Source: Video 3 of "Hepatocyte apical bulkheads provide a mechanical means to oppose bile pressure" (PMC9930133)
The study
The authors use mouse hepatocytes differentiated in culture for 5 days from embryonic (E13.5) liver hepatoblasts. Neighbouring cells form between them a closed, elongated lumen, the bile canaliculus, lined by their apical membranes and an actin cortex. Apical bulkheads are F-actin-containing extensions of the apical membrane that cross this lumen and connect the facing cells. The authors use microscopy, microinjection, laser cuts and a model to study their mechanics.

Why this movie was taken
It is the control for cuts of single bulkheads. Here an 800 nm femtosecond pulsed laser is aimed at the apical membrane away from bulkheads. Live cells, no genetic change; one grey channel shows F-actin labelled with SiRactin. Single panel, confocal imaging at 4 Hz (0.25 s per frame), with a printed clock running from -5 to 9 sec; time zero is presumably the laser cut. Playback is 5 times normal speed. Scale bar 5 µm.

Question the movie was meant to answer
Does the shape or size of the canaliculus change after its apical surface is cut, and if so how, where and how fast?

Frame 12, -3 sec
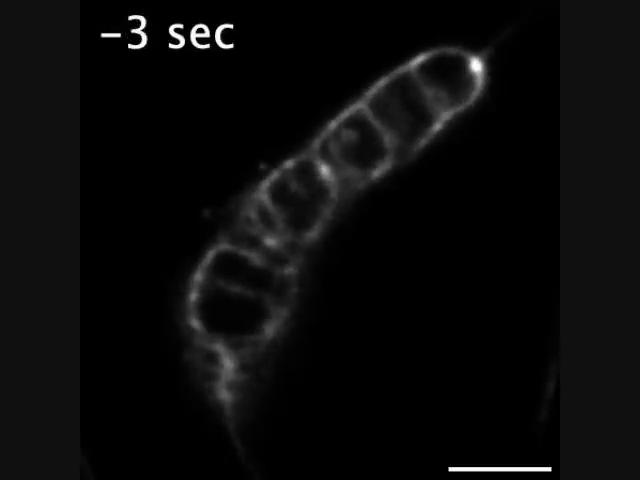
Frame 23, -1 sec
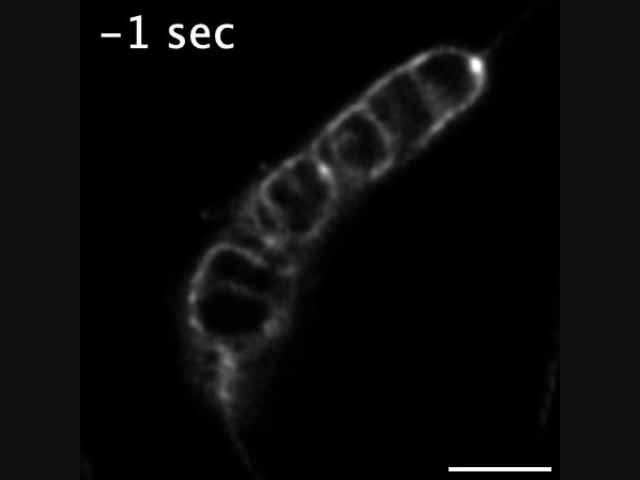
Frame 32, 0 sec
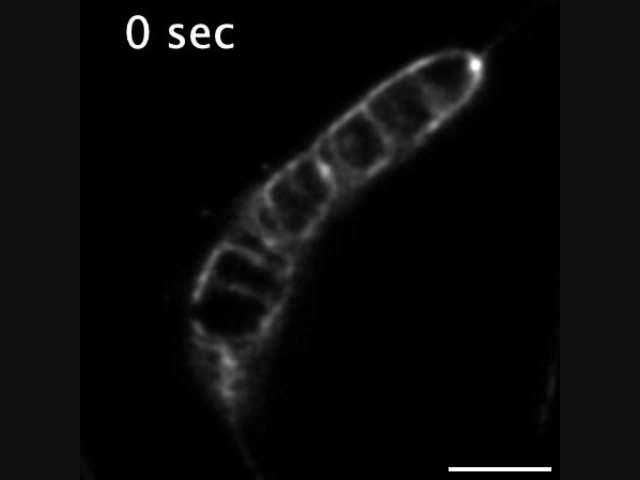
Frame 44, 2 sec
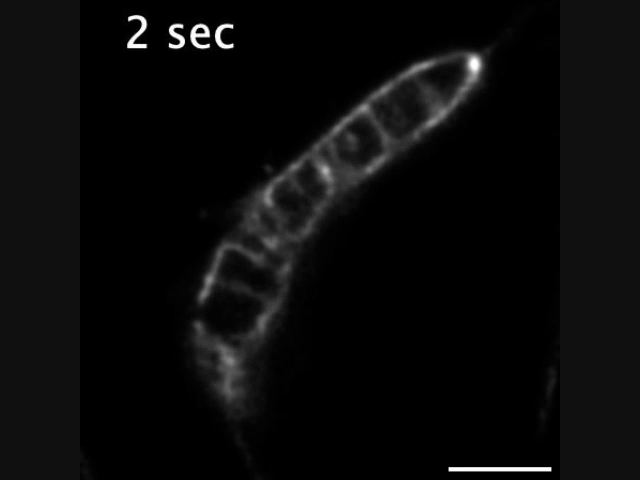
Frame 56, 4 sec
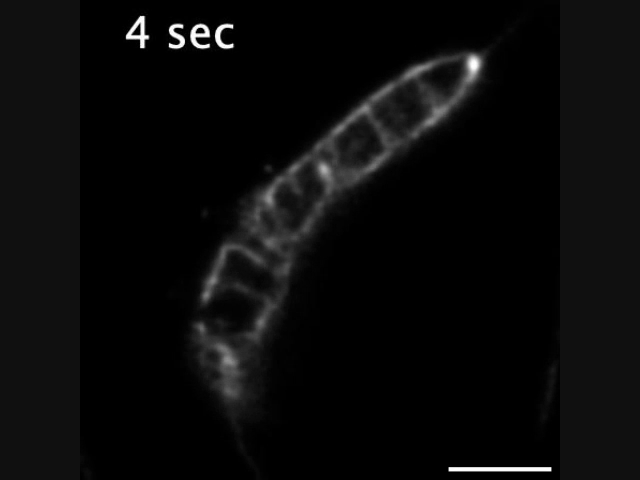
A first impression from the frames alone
One cut makes the whole canaliculus narrow almost in step, with little sign of bulkheads delaying it. Seen: at frame 28 the outline is intact and scalloped. By frames 31-32 the cut wall is flat and compartments several bulkheads away are already slimmer; earlier notes give 0.3-0.4 µm there against 0.5-0.7 µm at the cut. Taken as fractions of their final loss, near and far compartments are similar. Inference: the main resistance to outflow is probably the breach or the wall relaxation, and the bulkheads leave wide passages or are soft enough to transmit pressure. The extreme tip may lag slightly: it is still rounded in frame 31 and pointed by frame 33. If real, that lag would give the hydraulic resistance per bulkhead.

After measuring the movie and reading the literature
One puncture deflates the whole canaliculus nearly in step
In one canaliculus, cutting one end made all eight measured stretches narrow within the same quarter-second image and then follow nearly the same curve, so the partial walls inside did not visibly delay the collapse at 4 images per second.

What could not be tested comes first: pressure and flow were not measured, the direction of the confocal scan is unknown, and only one movie shows a leaking cut with intact bulkheads.

A closed bile canaliculus is a pressurised tube crossed by partial walls, the apical bulkheads. If these throttled fluid, a puncture at one end should empty the nearest compartment first. In this canaliculus 8 of 8 measured bands narrow in the first image after the cut, once duplicate frames are removed. Seven lose 26-31% of their width and the tapering tip 46%, with a fast step and then a slow phase of 2.0-2.6 s. The far bands lag the cut compartment by 0.03 s (sd 0.04), and an artificial one-image delay is detected. The first two images alone give 0.02 s, range 0.00-0.12; the first alone allows up to 0.26 s. I therefore claim a limit of about one image, not a finer one.

Two results go against a perfect step. The tip has lost only 0.19 of its total in the first image, against 0.27 at the cut; one image later this is gone. It could come from line scanning, which may read the tip about 0.1 s early, but this is unproven. And the middle bands lead the cut compartment by about 0.1-0.2 s, which no simple delay with distance predicts and which I cannot explain. Neither can be turned into a resistance per bulkhead.

Bulkheads keep their positions and most walls do not dim, against focus shift and bleaching. Video 4, without a leak, shows no deflation in 3 of 3 bands. Video 5 deflates slowly and roughly together, but its bulkhead had been cut. In Video 2 injected fluid raises blebs also at the far end, by eye.

The interpretation is partly supported. Wide passages are already established by anatomy, and a rough estimate predicts equalisation in about a millisecond, so synchrony at 4 Hz is expected. Whether the breach, the cytoplasm or wall relaxation sets the slow phase is open.

The paper reports deflation and its fast-then-slow course and draws its kymograph across the far compartment. I found no comparison of compartments there or in searches. This is a modest functional confirmation of known lumen continuity. Imaging at 50-100 Hz with known scan direction, in several canaliculi, would settle the delay.

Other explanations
1. Tip lag is real hydraulic delay per bulkhead (about 10%). For: first-image fraction 0.19 against 0.27; D+E 0.10 s from that image alone. Against: B, also beyond bulkheads, leads A; gone in the next image.
2. Tip lag from line-by-line scanning (about 45%, inferred). Laser scanning confocal, tip at the top; top-to-bottom lines would read it about 0.1 s early. Fitted delay against height -0.0004, -0.0003 and -0.00028 s/px (bootstrap -0.00023, sd 0.00014), expected -0.00046. Against: direction not stated or detectable; height and distance are confounded; neither fits all 16 walls (chi2 70 and 72) and opposite walls of A differ far more than scan timing allows (0.15 and 0.43).
3. Pressure falls at once and each wall relaxes with its own similar material time (about 40% as the cause of the slow phase). Then only the first two images constrain bulkhead delay.
4. Focus shift (below 5%): bulkheads keep their place, no general dimming (E1 upper wall falls from 128 to 118); the paper reports no measurable height change.
5. Active whole-cell contraction (below 5%): onset within one image, absent in V4. Not tested with an inhibitor.
6. Bleaching (below 3%): intensity is lost around the cut; 12 of 16 tracked walls are brighter at +1.

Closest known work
PMC9930133 (opened): same movie, deflation and a distant kymograph; no timing by compartment.
PMC8329733 (opened at matching passages), nearest for the meaning: bulkheads "never separate it completely, thus ensuring lumen continuity"; anatomy.
PMC10481669 (opened at matching passages): bulkheads do not close the lumen, allowing continuous bile flow; anatomy.
PMC7527507 (search openings only): diffusion-dominated bile flux, another question.
Left as new: a timing limit of about one image on pressure release past bulkheads, in one canaliculus. Searches showed no measured delay across bulkheads; that is not proof that none exists.

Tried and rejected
My first draft claimed a delay below 0.1 s; withdrawn, since the first image alone allows up to 0.26 s and scan direction is unknown. Wall tracking at bulkhead junctions failed and was left out. Regressions on height and distance did not separate the two; jitter and background noise did not reveal scan direction. Single-wall curves near the cut are unequal (A1 0.15 and 0.43), perhaps sideways motion and a faint far wall, so widths were used. V2 is brightfield with the pipette moving in, and was only judged by eye.

